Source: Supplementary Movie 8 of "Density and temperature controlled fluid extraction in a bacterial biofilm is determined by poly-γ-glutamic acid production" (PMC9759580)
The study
The authors place a 3 µl droplet of B. subtilis on MSgg agar, a biofilm-promoting medium, let it dry, and film the first hours of colony biofilm growth. They compare the wild type (NCIB 3610) with mutants to ask how the extracellular matrix affects early behaviour inside the colony.

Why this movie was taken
The text cites it for a strain lacking sinR, the key repressor of biofilm formation; without it, cells over-produce matrix. The file has no strain label and the text also cites this movie number in another context, so the genotype is likely but not certain. Single brightfield panel, no fluorescent marker, imaged from below through the agar. The comparable wild-type experiment was at 38 °C. The drying droplet leaves more cells at the colony's outer boundary than inside. Printed clock 0.0 to 29.9 s, 300 frames, about 0.1 s apart; time since deposition not given. Scale bar 100 µm.

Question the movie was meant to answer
In a matrix over-producing colony, what, if anything, changes or moves over half a minute, and where relative to the colony edge?

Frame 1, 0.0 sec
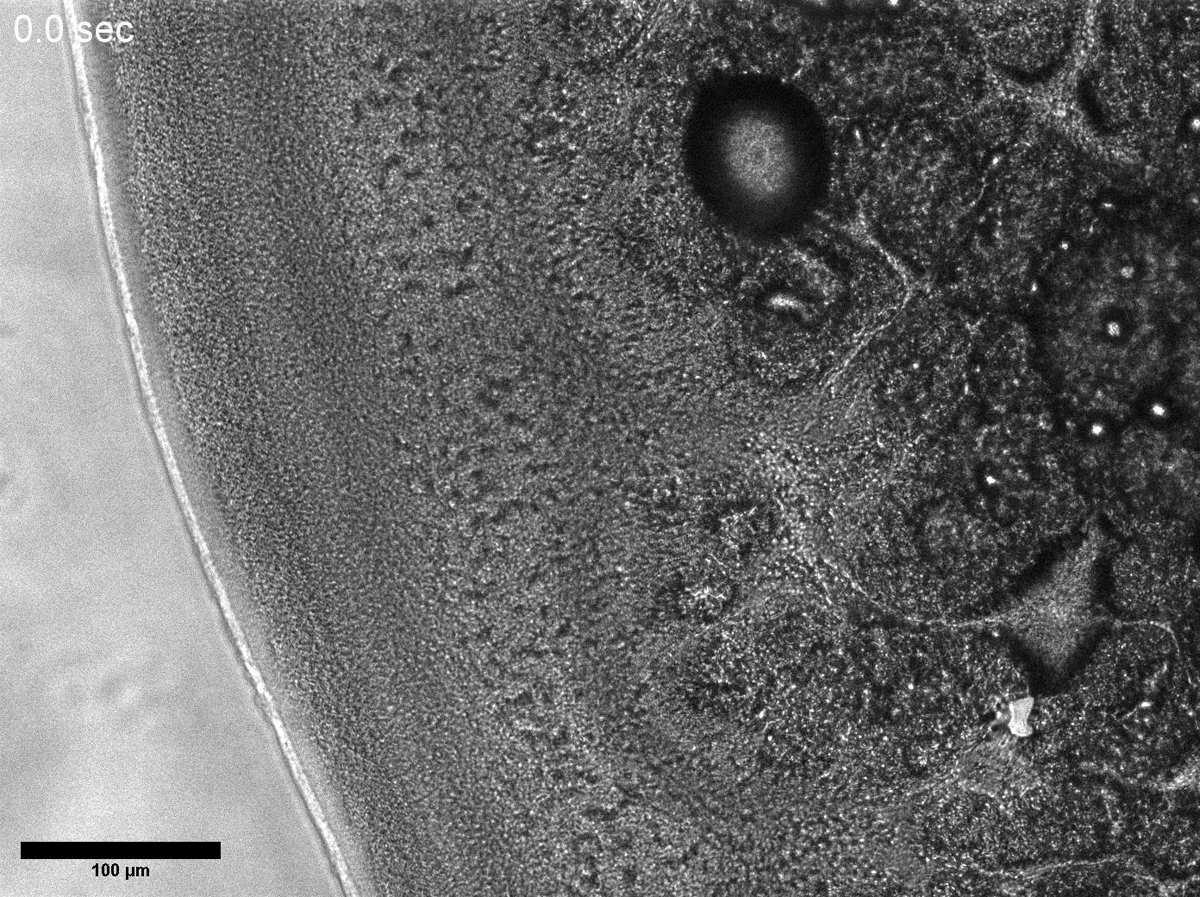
This is the margin of a young *Bacillus subtilis* colony on agar, where rod-shaped cells multiply in a thin wet layer and can either swim with flagella or bind together in matrix. In work on other colonies, that matrix is mainly exopolysaccharide and TasA protein fibres, with the BslA protein forming a water-repellent coat. SinR normally holds the exopolysaccharide and TasA operons off until SinI antagonises it. If this is the sinR mutant, as is likely, matrix genes are on constitutively, and cells tend to chain, clump and lose swimming, partly because EpsE, made from the same operon, disengages the flagellar motor. The movie asks whether such a population can still move on a timescale of seconds, too fast for growth to matter much.

The colony already has zones. Its smooth boundary encloses a dense, finely granular band of cells roughly 100 µm wide, consistent with the extra cells the drying droplet left there. Further in, small dark patches interrupt the layer, then the population becomes a patchwork of rounded domains separated by bright seams, probably clumped, matrix-bound cells with uneven thickness. The dark-rimmed round and angular areas may be fluid pockets or gaps. A single frame cannot show which cells, if any, are moving.

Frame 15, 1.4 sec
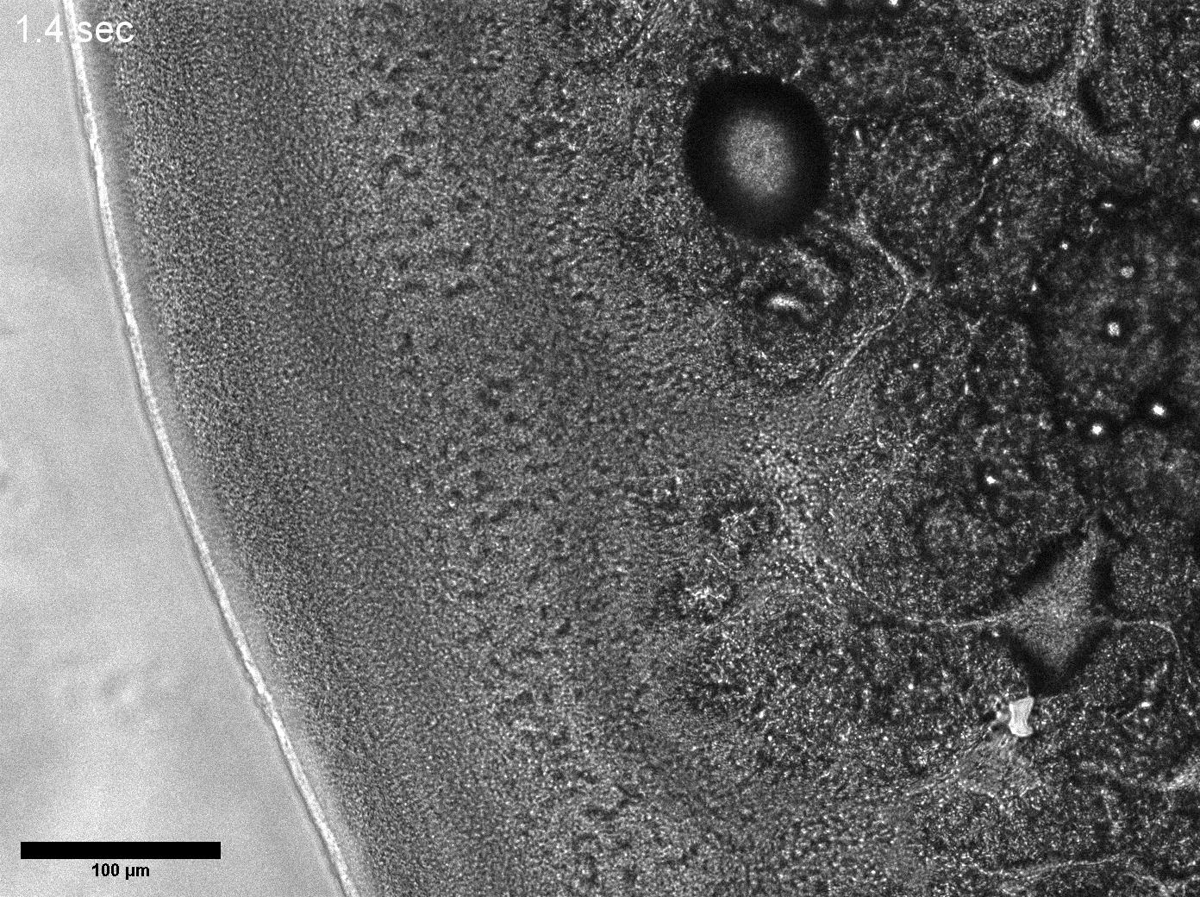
The colony has a slowly reshuffling outer band and a nearly fixed interior. Within the dense rim the cell-scale grain is almost unchanged after 0.1 s, but after 1 s it is only about 70% alike in the outermost 30 µm and about 80% alike 60 to 90 µm in. Just inside, around the dark patches, it is still about 94% alike, and among the deep domains it has hardly changed. The mobile layer therefore grades into the fixed one.

That pace argues against free swimming as the usual behaviour. A cell swimming at tens of µm/s travels about its own length in 0.1 s and would scramble the grain between successive moments. Rim cells more probably shift or tilt by a fraction of their length each second. Weak flagellar pushing, thermal jostling in a wet layer or slow local flow could each do this. The interior's stillness fits cells held by matrix, though matrix itself is unseen.

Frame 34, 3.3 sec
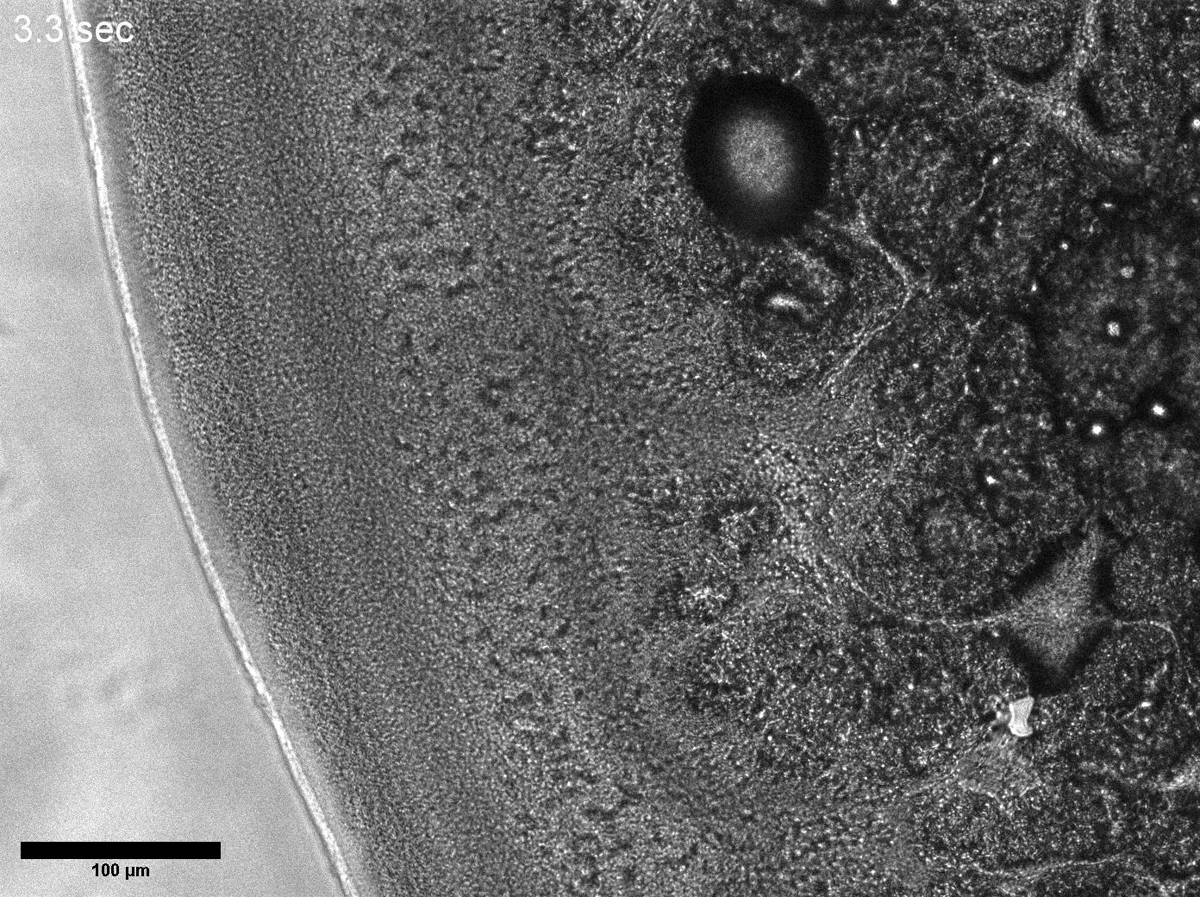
The colony keeps the same division of behaviour for another 1.9 s, so this looks like a sustained state. After 3 s the grain is only about half alike through the rim, yet more than 85% alike among the dark patches just inside, with no piling up or thinning of cells. Such slow loss of pattern means that most rim cells are not swimming freely. A cell at 20 µm/s would cover nearly 40 µm in this interval. A small swimming minority could still be hidden in the crowd.

The boundary has begun to creep outward, by only about 0.1 µm since the start, so slowly that it looks still from moment to moment. The dark patches keep their outlines and neighbours. They are probably clumps or thin spots held by matrix or by adhesion to the agar, and cells reshuffle far more slowly around them than nearer the edge.

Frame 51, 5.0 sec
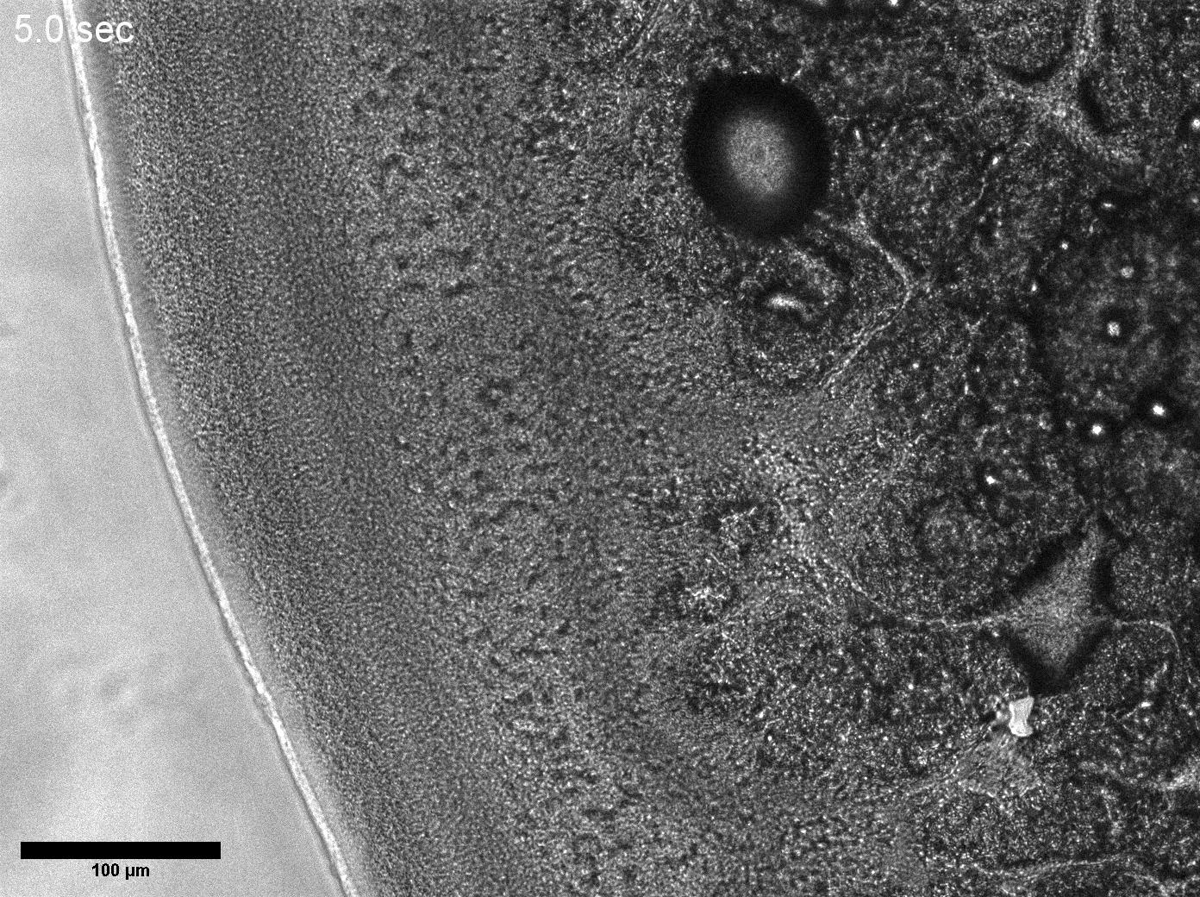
Besides reshuffling, the rim's cells are carried together along the colony edge. The drift is fastest about 40 to 80 µm inside the boundary, roughly 0.15 to 0.2 µm/s, all in one sense, and falls off both toward the edge and toward the dark patches. It also has a smaller outward part, about 0.04 µm/s, matching the boundary, which has advanced about 0.2 µm in 5 s. The dark patches lag, having moved about 0.1 µm, and the clumped domains do not move.

This is a slow, sheared creep, unlike vigorous collective swimming. In other work, dense swimming *B. subtilis* form vortices with a correlation length near 45 µm (PMC6203773), and the fluid over a swarm flows at about 6.7 µm/s (PMC4613199). Nothing like either is visible. Growth pressure, slow fluid movement or weak flagellar pushing could drive the creep. Matrix-linked chains may damp faster motion, though this is a guess.

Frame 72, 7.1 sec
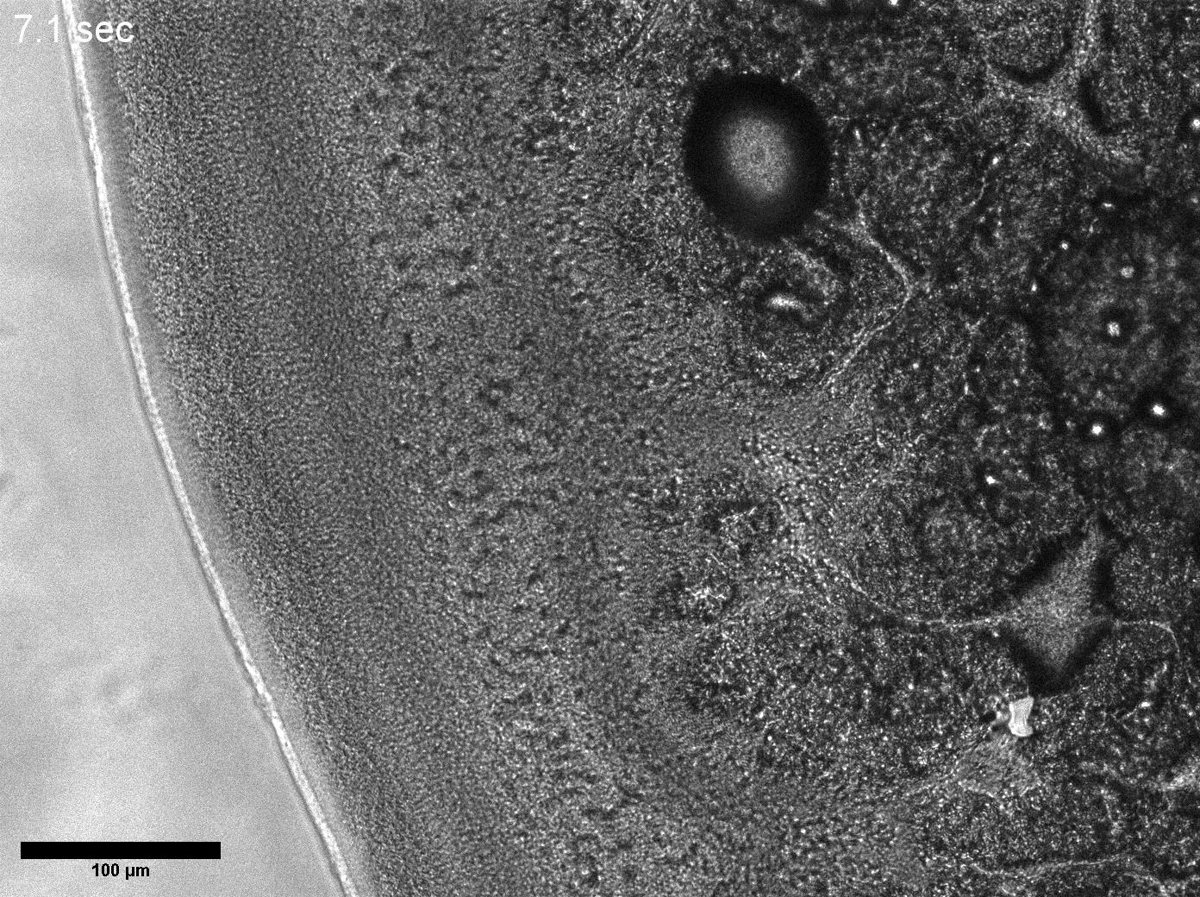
The outer band's broad architecture stays constant while its cells reshuffle within it. A dark belt centred about 90 µm inside the boundary and a fainter dark streak about 50 µm inside, with a lighter strip between, keep their places and contrast. They therefore record standing differences in cell packing or layer thickness, probably set as the droplet dried or by growth since.

On the scale of single cells the picture is different. Over 5 s the rim's grain becomes less than 40% alike, so many cells have shifted, tilted or changed neighbours. Because the belt survives this turnover, the cells must be exchanging places locally instead of surging together.

The along-edge drift continues at a fraction of a µm per second. The dark patches and clumped domains remain in place, consistent with cells there being bound together or stuck to the agar.

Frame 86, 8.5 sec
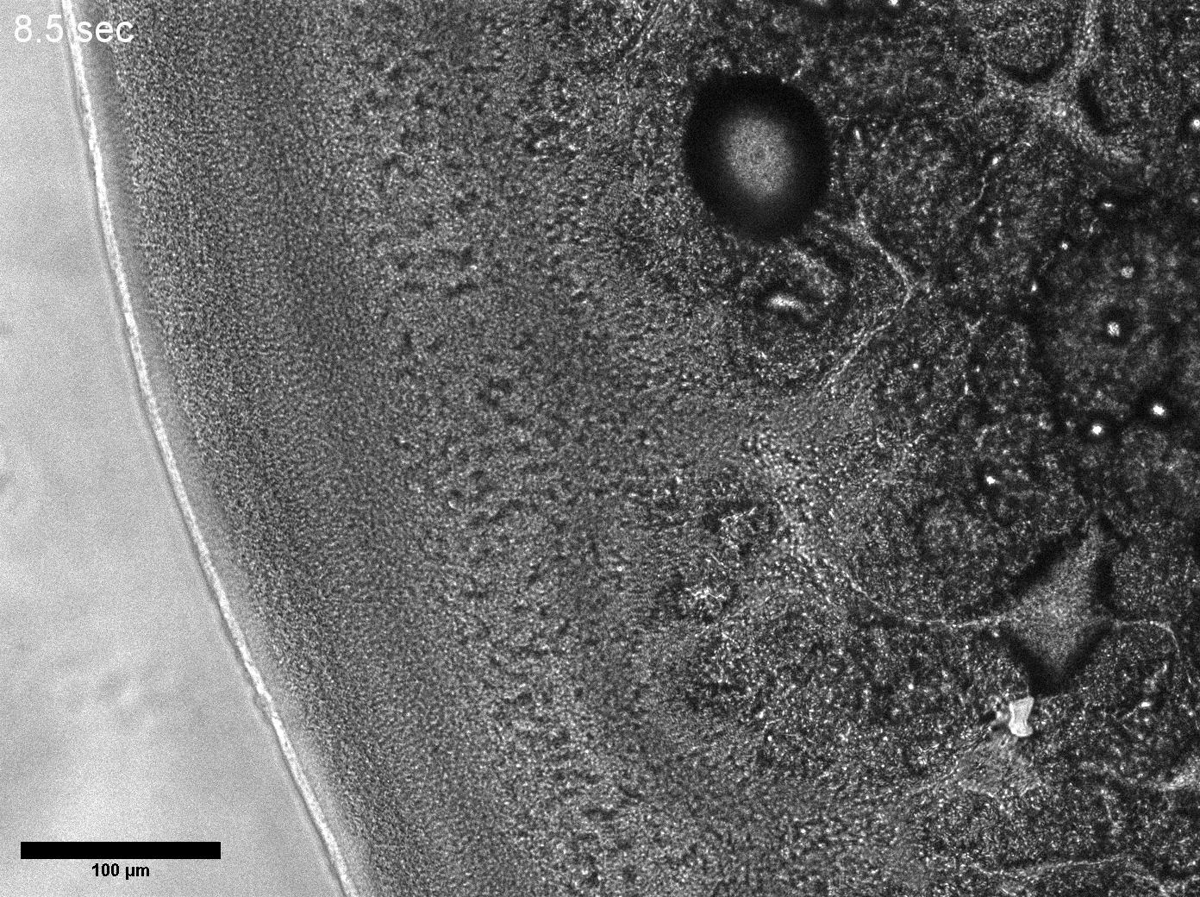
The rim's cells jostle locally and do not move in large groups. Apart from the slow drift they share along the edge, their velocity fluctuations are essentially unrelated beyond about 20 µm, so no swirls, jets or rafts tens of µm across are forming. The belt and the fainter streak keep their position and contrast, so there is also no sign of the layer rising, thinning or reorienting over long stretches.

Short-range jostling on top of a steady creep is what a crowded, viscous layer would show. Cells could be nudged by thermal motion, by a few turning flagella or by neighbours being pushed along, and the grain cannot separate these.

The boundary has now advanced about 0.3 µm. The dark patches have hardly moved, and the cells between them reshuffle much more slowly than those in the outer 80 µm.

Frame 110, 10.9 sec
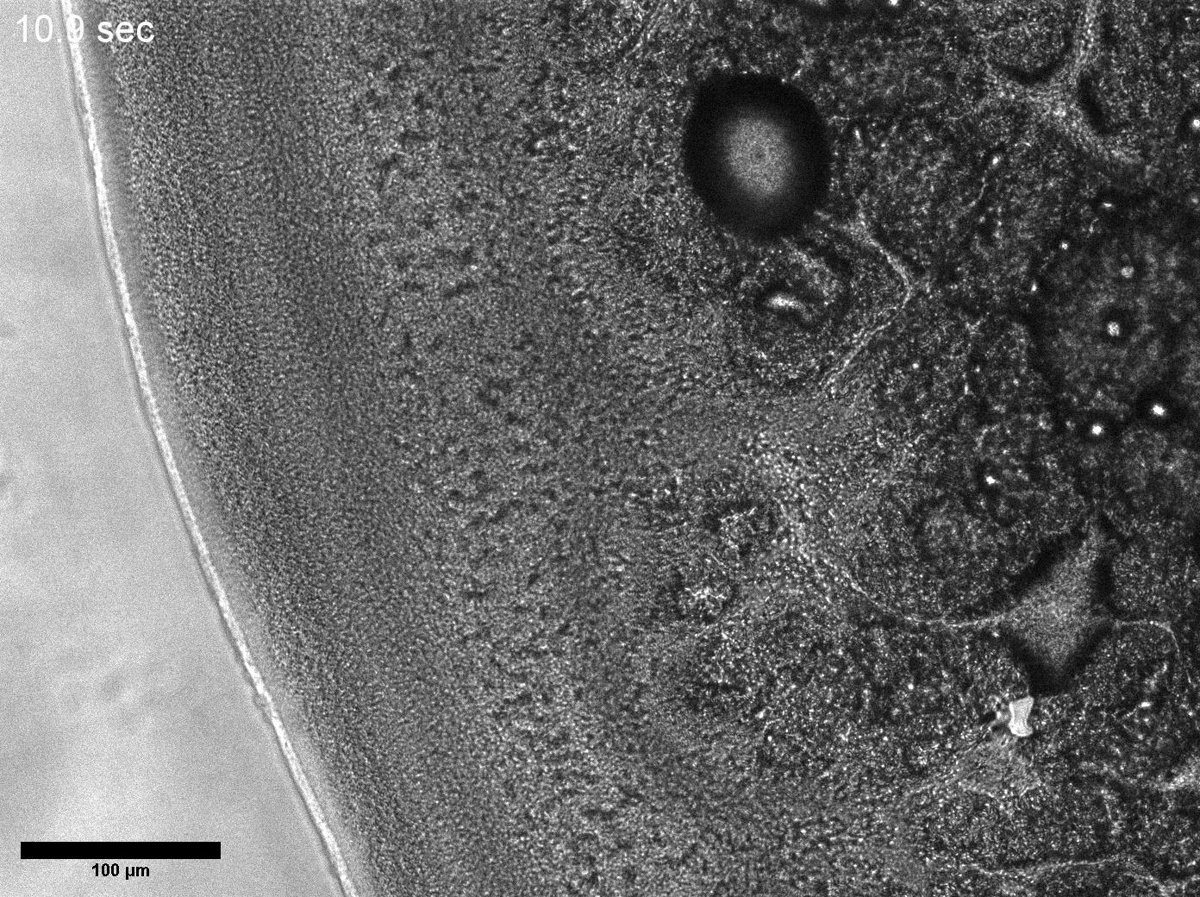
Ten seconds of reshuffling now show how mobility tapers from the colony edge inward. In the outer 90 µm only about a fifth of the grain's pattern survives 10 s, so most cells have changed place or tilt. Around the dark patches, 110 to 180 µm in, roughly two thirds survives, and beyond about 220 µm nearly 90%. The change is graded and begins at the dark belt about 90 µm inside the boundary, which itself holds its position.

A gradient of this kind would fit cells becoming more tightly matrix-bound, more crowded or less wetted with distance from the edge. The movie reports none of these directly. The belt is probably a standing difference in packing or thickness, and it shows no pulse, splitting or merging.

The boundary has crept outward about 0.4 µm since the start, while the deep domains have moved less than 0.1 µm.

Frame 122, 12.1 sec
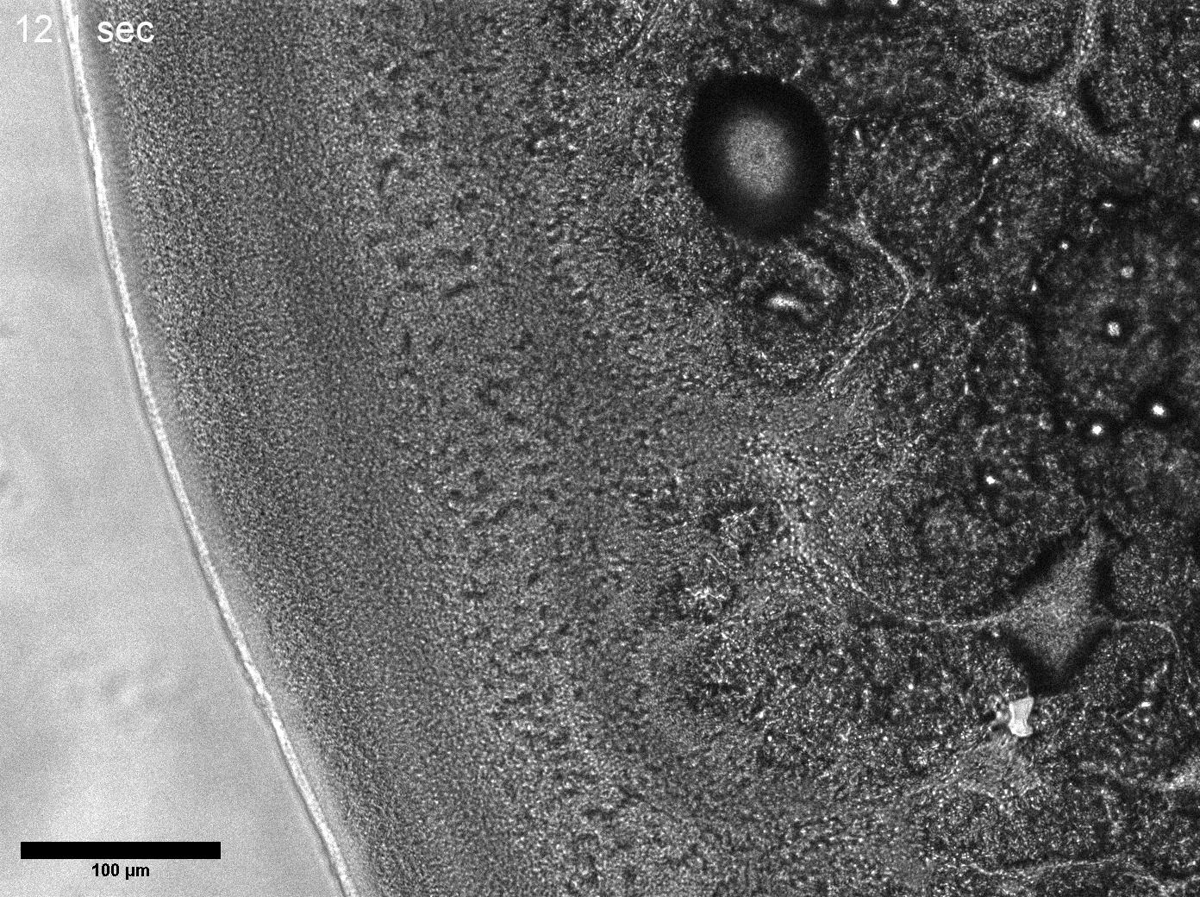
The colony remains in the same steady state over these 1.2 s, with the rim reshuffling and the interior nearly fixed. The inner border of the mobile band is soft. Cells around the dark patches slowly shift or tilt, so patch margins alter a little while the patches keep their places and neighbours. This suggests cells working their way past anchored clumps or thin spots.

The patches as a set have crept about 0.2 µm toward the boundary, half as far as the boundary itself has moved. The deep domains have barely moved at all. The whole outer layer is therefore stretching or sliding outward slightly, most at the edge and least inside. Growth within the rim could produce that, as could a wet layer spreading over the agar.

The dark belt and the fainter streak nearer the edge are unchanged, so no wave crosses the band.

